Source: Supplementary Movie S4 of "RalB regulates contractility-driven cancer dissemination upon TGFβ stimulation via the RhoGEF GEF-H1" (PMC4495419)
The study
The authors treat human lung adenocarcinoma A549 cells with TGFβ, which induces epithelial-mesenchymal transition, and test how Ral and Rho-family signalling act in their invasion of a matrix.

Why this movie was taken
It tests a ROCK inhibitor, Y27632, in the Circular Invasion Assay. ROCK is the kinase through which RhoA regulates actomyosin contractility. A stopper leaves a cell-free space beside a monolayer on a glass-bottom dish; it is removed and 50% Matrigel is laid over the cells and fills the space, so cells touch glass below and matrix above and in front. Both panels show TGFβ1-treated cells: left, without Y27632; right, with Y27632 (10 µM, also given for 2 h before the assay). In each panel the monolayer starts at the left and the Matrigel-filled space is to its right. Transmitted-light greyscale images, no fluorescent marker. One frame every 60 min for 48 h. Scale bar 100 µm.

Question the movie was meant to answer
Does Y27632 change how TGFβ-treated cells move into the matrix, in number, speed or cell shape?

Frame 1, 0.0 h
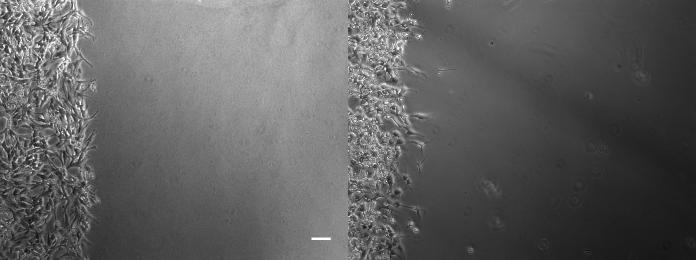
These A549 carcinoma cells have been pushed by TGFβ toward a mesenchymal state, in which cells typically loosen their junctions, elongate and gain motility. To enter the Matrigel in front, a cell must extend a protrusion, driven largely by Rac/Cdc42-dependent actin assembly, grip glass and matrix through integrins, and bring its body and rear forward. RhoA acts through ROCK in that last step: ROCK raises myosin II light-chain phosphorylation, which powers cortical tension and tail retraction. Blocking it could therefore slow invasion by stranding the rear, or favour it by releasing protrusion from contractile restraint. The experiment asks which effect dominates.

At the start both populations are still essentially monolayers beside an empty matrix. The untreated cells are packed and spindle-shaped, consistent with EMT, and their front is fairly even, with only short tips reaching out. The Y27632 front is already more ragged: several cells extend thin, tapered processes up to roughly 100 µm past the sheet, and one slender cell or fragment lies ahead of it. The 2 h pretreatment probably explains this, since low contractility lets protrusions lengthen quickly, but uneven stopper removal could also leave stragglers. The inhibited sheet also looks more granular, though focus may contribute. Nothing here yet measures invasion.

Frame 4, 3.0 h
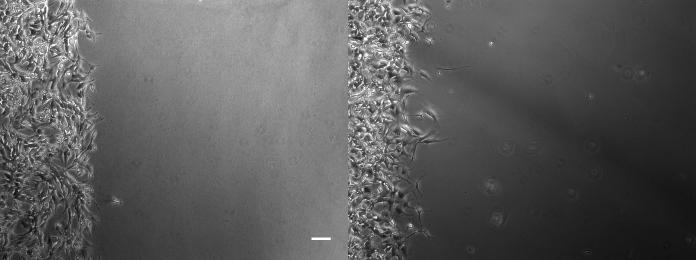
The ROCK-inhibited cells are already entering the matrix, individually and with their rears lagging. One leader near mid-front has moved its body roughly 50 µm outward, mostly in the first two hours, while a thin tail still reaches back to the sheet. Just below, a branched cell pushes its leading process outward, quickly at first and only slightly in the third hour. Both fit continued actin-driven protrusion with weak myosin-powered retraction, though TGFβ-treated cells can also elongate without the drug. The slender object ahead lengthens from about 165 µm at 1 h to nearly 200 µm while its rear stays almost fixed. It shows no clear cell body, so it may be a very thin cell, a long process or a fragment.

The untreated front has barely advanced, and its tips remain short. One compact, refractile cell or small cluster has left its lower edge and now lies about 100 µm ahead; whether it crawled or simply detached is unclear. The inhibited sheet now resolves into distinct cells, so focus explains part of its early granular look, but those cells still appear rounder than the spindles of the untreated sheet.

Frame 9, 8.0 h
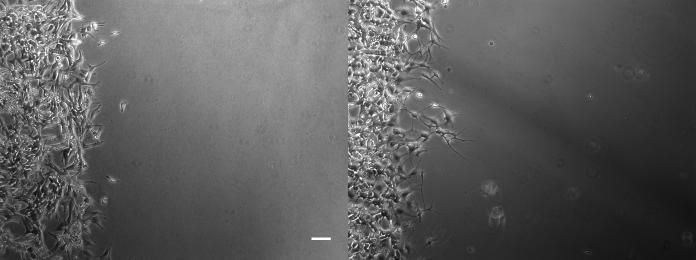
The two populations now differ most in how cells leave the sheet. Around mid-front, the ROCK-inhibited cells build a branched network: the lower leading tip advances about 120 µm in 5 h and splits into several long processes, while cells behind stay joined to it and to the sheet by thin strands. The tailed leader also moves its body, roughly 100 µm, so low ROCK activity does not prevent translocation. Nor does it keep cells spread out: an upper cell crawls along the front as a compact body at about 40 µm per hour. At 6 h it reaches the place where the slender outlying object had its rear. That object vanishes between 5 and 6 h, so whether it was a cell that retracted stays unknown.

Untreated cells now leave singly as short, compact bodies. One near mid-edge detaches by about 5 h and advances roughly 95 µm by 8 h; others emerge near the top. Their clean release fits effective rear retraction. The loose cell noted earlier elongates and moves along the edge, so it is alive and probably crawling. The inhibited front still leads, but individual untreated cells are not clearly slower.

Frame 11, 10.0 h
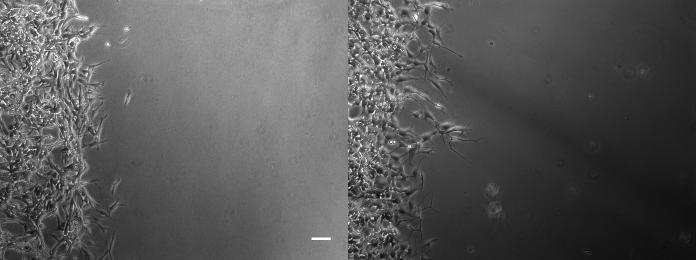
The ROCK-inhibited cells are uncoupling protrusion from body movement. Near the upper front, one cell pushes a single straight process about 80-90 µm farther in 2 h, at a steady pace, while its body hardly moves. Actin-driven extension therefore continues with ROCK inhibited, and the body lags, as expected if contractile pull is weak. The leading branched group slows, its farthest tip gaining only about 30 µm. Between 9 and 10 h its upper neighbour loses the curved strand trailing behind it and lines up with the group, sending new processes forward, so links can still release under the drug. Just behind, a cell that was rounded at 8 h stretches out from the sheet, possibly overlapping a neighbour.

The untreated cells that left the sheet now follow two courses. The mid-edge cell becomes a spindle and shifts about 50 µm, mostly along the edge, and two near the lower edge elongate or branch, so compactness was temporary for them and is not by itself a contrast with Y27632. Two near the upper edge instead draw into refractile balls, probably because they have too little adhesion to spread.

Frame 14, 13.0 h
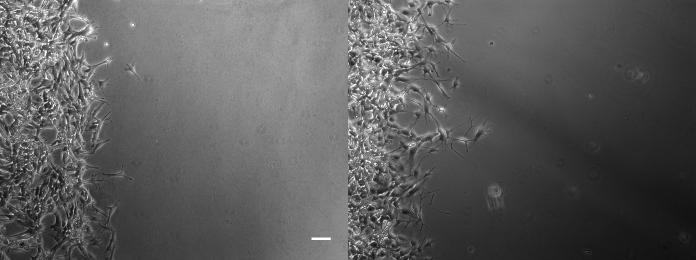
The ROCK-inhibited cells are now bringing their bodies forward, in bursts. The cell whose straight process had outrun it moves its body about 70 µm while the tip barely advances, closing much of the gap; the uncoupling noted earlier was thus a delay rather than lasting failure. The farthest leader jumps roughly 100 µm between 10 and 11 h, pulls in to a compact, spiky body, then slows as it spreads again. A cell above also compacts and advances, with a strand over 200 µm long running back to the sheet, either its tail or a neighbour's process. Residual myosin activity or elastic recoil probably powers these surges, with poor rear release leaving the strands.

The untreated cells turn over their shape faster but gain little depth. Two round up at 11 h and re-elongate by 12 h, with no daughters evident. The mid-edge cell travels about 140 µm, almost all along the edge, so it has speed without inward direction. The inhibited cells remain the deeper invaders.

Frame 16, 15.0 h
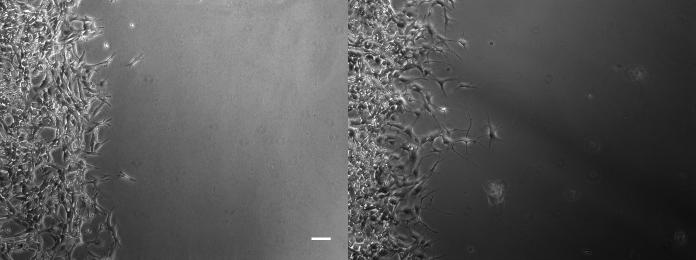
The ROCK-inhibited leaders are now breaking free of the cells behind them, so the drug delays rear release without preventing it. The farthest cell moves about 50 µm, its link to the star-shaped follower thinning at 14 h and gone by 15 h. It then stretches long processes parallel to the front, probably because protrusion continues without a settled direction. The follower barely moves. A compact cell higher up extends forward and becomes a free spindle, about 55 µm farther in.

Near the top, the cell that had caught up with its straight process turns away and advances about 60 µm. A thin line stays where that process lay: perhaps an adherent remnant left by incomplete retraction, or another cell's process.

Without the drug, a cell at the lower front brings its rear in by 15 h and separates, its tip gaining almost nothing, as expected from working contractility. The mid-edge cell keeps moving mainly along the edge. Depth still favours the inhibited cells.

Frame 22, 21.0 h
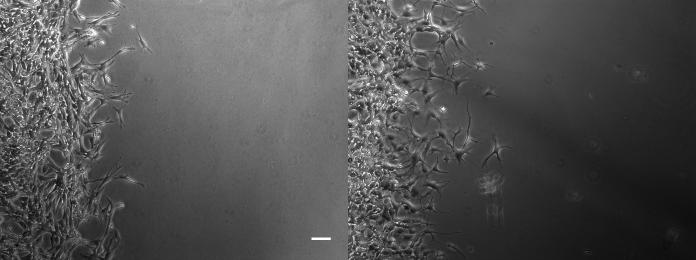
The ROCK-inhibited population is now invading through recruitment: more cells spread out from the sheet as a loose branched network, which covers nearly twice the matrix area occupied without the drug. The farthest leader meanwhile nearly stalls in depth. It drifts about 80 µm along the front with long processes in several directions, so protrusion continues but probably lacks a dominant front to steer by. Its former follower holds its body in place while its process parallel to the edge grows from about 130 to more than 200 µm. Two upper cells keep advancing, gaining roughly 95 and 130 µm in depth over 6 h; both end compact, showing again that low ROCK activity permits body translocation. One cell behind them has stayed round, refractile and still since about 13 h, so not every invader keeps moving.

Without the drug, the sheet also loosens, sending out pointed strands of linked cells; one upper tip gains about 100 µm. The lower cell's separation at 15 h was brief, since it is joined to a cell behind from 16 h. The roaming edge cell rounds at 17 h, then re-elongates, gaining only about 50 µm inward, and two cells rounded since 10 h remain parked near it. Inhibited cells remain deeper and more branched.

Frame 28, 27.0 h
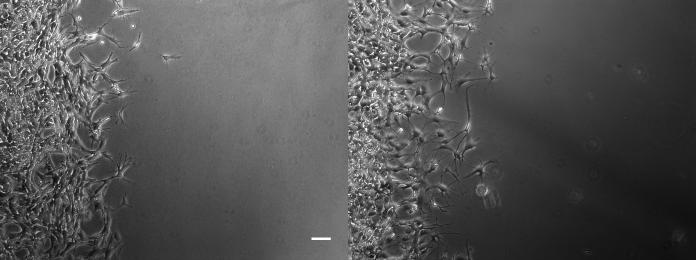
The ROCK-inhibited front is filling in more than deepening, because leading cells turn, divide or move along the front. The farthest leader turns partly back, ending about 85 µm shallower and 105 µm farther along the front. Its former follower is now creeping up its own long process: the body moves about 75 µm parallel to the edge in 6 h while the process, still roughly 200 µm long, advances ahead of it. Low ROCK activity therefore still permits slow, steady traction. One advanced upper cell rounds at 22 h, becomes a bright doublet at 23 h and is replaced by two linked bodies at 24 h, which draw about 95 µm apart by 25 h. It has most likely divided, so growth as well as migration can populate the matrix. Branched cells continue to fill in behind.

Without the drug, a strand from the sheet meets the roaming cell at 22 h. Two cells part by 24 h, one still tethered to the sheet; which is which cannot be told. The other moves roughly 90 µm inward between 23 and 27 h as a short, free spindle, probably combining persistent polarity with effective rear release. It now rivals the inhibited leaders in distance from its sheet. A lower cell extends forward, then retracts by 26 h, so untreated invasion remains uneven.

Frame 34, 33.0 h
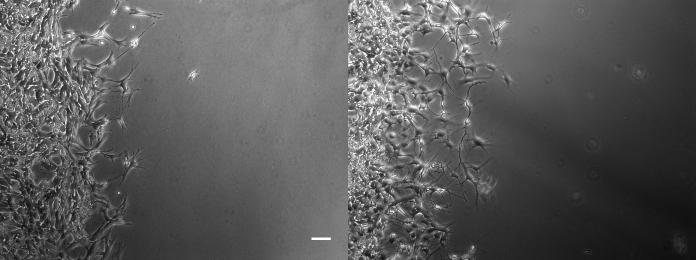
The ROCK-inhibited cells are reorganising into chains, with movement running along existing processes rather than deeper into the matrix. The former follower keeps creeping up its own long process, now about 120 µm in 6 h and parallel to the edge, a little faster than before. A second cell joins the same line from behind by 33 h, probably guided by the adherent process or by matrix its predecessor altered. Nearer the sheet, the cell that had stayed a refractile ball since about 13 h is met by a neighbour's process, then stretches out at 32 h and looks like two bodies at 33 h. It was therefore alive; division or overlap with a neighbour could explain the pair. Outermost depth changes little, although one upper cell gains about 85 µm.

The lone untreated cell keeps travelling, about 140 µm inward, steering increasingly along the front after 30 h and switching between spindle and compact shapes. It now appears to lead either population in distance from its sheet. An upper untreated cell also extends roughly 100 µm, and a neighbour rounds at 33 h while thin fibres still moor it on both sides, as in a cell entering mitosis. Most others advance little, so this depth reflects one exceptional cell rather than the population.

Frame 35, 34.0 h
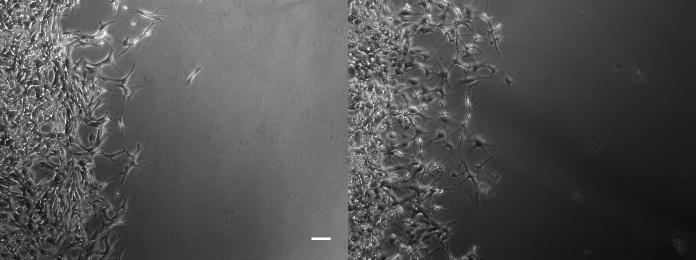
An untreated cell near the upper edge has most likely just divided. At 33 h it was a bright ball moored by straight fibres on both sides; now two compact bodies lie on the same line, one about 85 µm forward along the old process. In other cells, retraction fibres guide daughters as they respread (PMC7614879), which would let a division place a cell deeper in the matrix without ordinary crawling. The lone untreated cell changes from a compact, spiky shape to a free spindle but barely moves, so its travel is intermittent.

The ROCK-inhibited chains may be loosening. Beyond the mid-front, a gap opens in the long process below the two cells that share one track: the upper part ends in a short fork and the lower cell keeps a stub. A chain nearer the sheet also separates into two bodies. Slender links may be releasing at their tips, but brightness and focus change in this hour and could hide the thinnest strands, so rupture is not established. Near the top, a compact cell and a process that already reached it line up into a straight strand of nearly 200 µm, mostly parallel to the front, so it adds no depth.

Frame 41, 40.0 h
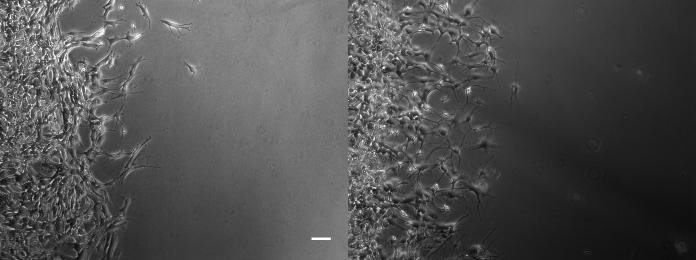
Untreated invasion no longer rests on one exceptional cell, because a second has broken free. Near the upper edge, the forward one of the two newly separated cells meets a neighbour with a forked front at 35 h, and the overlapping pair parts by 37 h. One of them, probably the forked neighbour, carries body and tip together about 130 µm inward by 40 h; the other stays behind it. This pairing of protrusion with rear release fits intact ROCK-driven contraction. The first lone cell stalls, however, reshaping repeatedly and shifting only about 40 µm along the front. Lower down, linked cells swing into forward-pointing spindles, their leading tip gaining roughly 100 µm.

The ROCK-inhibited cells keep remodelling with little net depth. One outer cell separates as a slender spindle, gaining only about 40 µm inward before shortening at 40 h. On the shared mid-front track, the process below is traceable again at 35 h, so that chain was not lastingly broken then. The upper cell draws into a bright, compact body from about 38 h, through either residual contraction or rounding before division. Behind it, a star-shaped cell keeps several long, arched processes but barely moves, probably because competing protrusions leave it without a dominant front.

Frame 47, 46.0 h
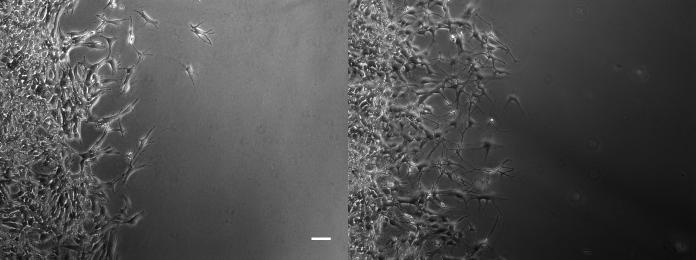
The two populations now invade in clearly different forms: untreated depth rests on a few free cells, whereas the ROCK-inhibited cells advance as a broad, slender network covering nearly twice the area. The second free untreated cell carries its body about 130 µm inward with no lasting tail, steering by a fan of short front processes, as expected when contractility keeps the rear coupled to the front. The first lone cell still only reshapes. At mid-edge, a rounded cell apparently respreads within an hour into a forked leader; below it, another compacts and separates by 42 h but hardly travels, so release alone does not produce invasion.

With Y27632, the compact cell on the shared track most likely divides: it is an almost perfect sphere at 41 h, an elongated doublet at 42 h and two bodies nearly 70 µm apart at 43 h, both with long arms by about 44 h. ROCK inhibition thus does not stop cells rounding and separating here. Upper processes and a branched lower cell each gain roughly 75 µm, and a lower strand straightens inward. The outermost cell bends into an arch without advancing, so others draw level with it. One cell contracts from a spread shape at 41 h and stays small and refractile, possibly dying.

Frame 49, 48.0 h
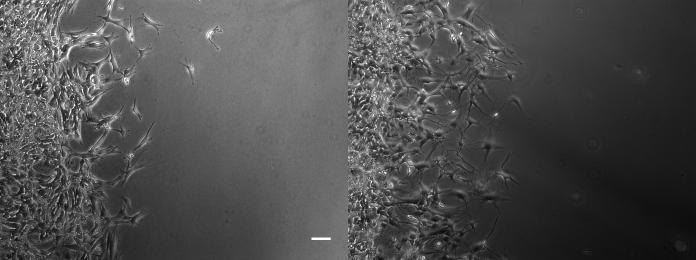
The experiment ends with both populations still motile, but with release and protrusion coupled differently. Without the drug, the forked mid-edge leader thins its link to the cells behind at 47 h and is a free spindle by 48 h. It then lies partly along the edge, so separation again brings little depth. The second free cell stretches first, then carries its body about 55 µm inward, mostly in the last hour, and ends bent and compact: protrusion followed by a rapid rear advance, as expected of intact contractility. The first lone cell only reshapes.

With Y27632, the network barely deepens. The branched lower cell throws out a long process at 47 h and withdraws it by 48 h, moving only about 30 µm, while the arched cell holds its place. The small refractile object drifts about 35 µm, so my suggestion that it was dying remains unproven.

Overall, ROCK inhibition did not block entry: in this field it favoured many slender, branched invaders, while the farthest untreated travel came from two free cells.

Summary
TGFβ-treated A549 cells enter the matrix by extending actin-driven protrusions, gripping glass and matrix, then bringing up body and rear, a step that ROCK-driven myosin contraction normally helps. With Y27632, tapered processes already led the sheet at 0 h. Tailed and branched cells then advanced early, reaching roughly 350 µm by 10 h, when the untreated front was still fairly compact. Protrusion often ran ahead of the body, which followed in surges (10-13 h) or by steady creeping (21-33 h). Some links released (15 h), so rear release was not abolished. From about 21 h the leaders slowed in depth while followers filled in a broad, branched network. Untreated cells left more sparsely, as short spindles or linked strands, many travelling along the edge; a few stayed rounded and still. One free cell moved inward from 23 h and a second from about 35 h. By 48 h these two lay about 500-650 µm out, and the outermost inhibited cells about 500-570 µm. Probable divisions occurred in both populations (23-24 h and 42-43 h with Y27632, 33-34 h without).

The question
Largely answered for this field. Shape differs most clearly: inhibited cells are more slender and branched, with long processes (10, 21 and 48 h), against shorter spindles without the drug. Occupation of the matrix also differs. The area beyond the starting line, divided by front length, reached about 120 µm with Y27632 against 75 µm at 10 h, 240 against 140 µm at 21 h, and 425 against 225 µm at 48 h; the ratio held at about 1.7-2.1 when the detection threshold was changed. It grew about twice as fast in the first day (10-11 against 6 µm per hour) and stayed faster later. More or larger, longer cells could each raise area, so cell number is not measured. Single untreated cells can move as fast, and maximum depth ends similar. There is one field per condition, with an initially more ragged inhibited edge; the untreated panel is the same recording as in Movie S1, so it adds no replicate. In colon carcinoma cells Y27632 also raises invasion of Matrigel (PMC7414216), whereas in irradiated A549 cells it reduced migration (PMC4099995), so context matters. The movie cannot show that ROCK is the sole target, or separate invasion through matrix from crawling on glass beneath it.

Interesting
First, an inhibited body crept about 200 µm up its own long process from 21 to 33 h, at roughly 15 µm per hour, and a second cell joined the line. Processes may act as tracks, pulled by residual myosin activity. I am sure of the movement, less of the mechanism. Imaging myosin light-chain phosphorylation and adhesions, or adding blebbistatin, would test it.

Second, separation did not ensure inward invasion: untreated cells moved along the edge (10-13 h), and inhibited leaders turned parallel to it with several processes. Direction may limit depth as much as motility. I am moderately sure; tracking persistence with a Rac or Cdc42 biosensor would test this.

Third, the upper edge of the dense untreated sheet lies about 50 µm behind its starting position by 48 h, with rounded gaps between linked cells. Tissue tension or simple emigration could explain it, and I am unsure which, since gaps also form with Y27632. Laser-cutting linked strands and measuring recoil, with nuclear tracking, would distinguish them.

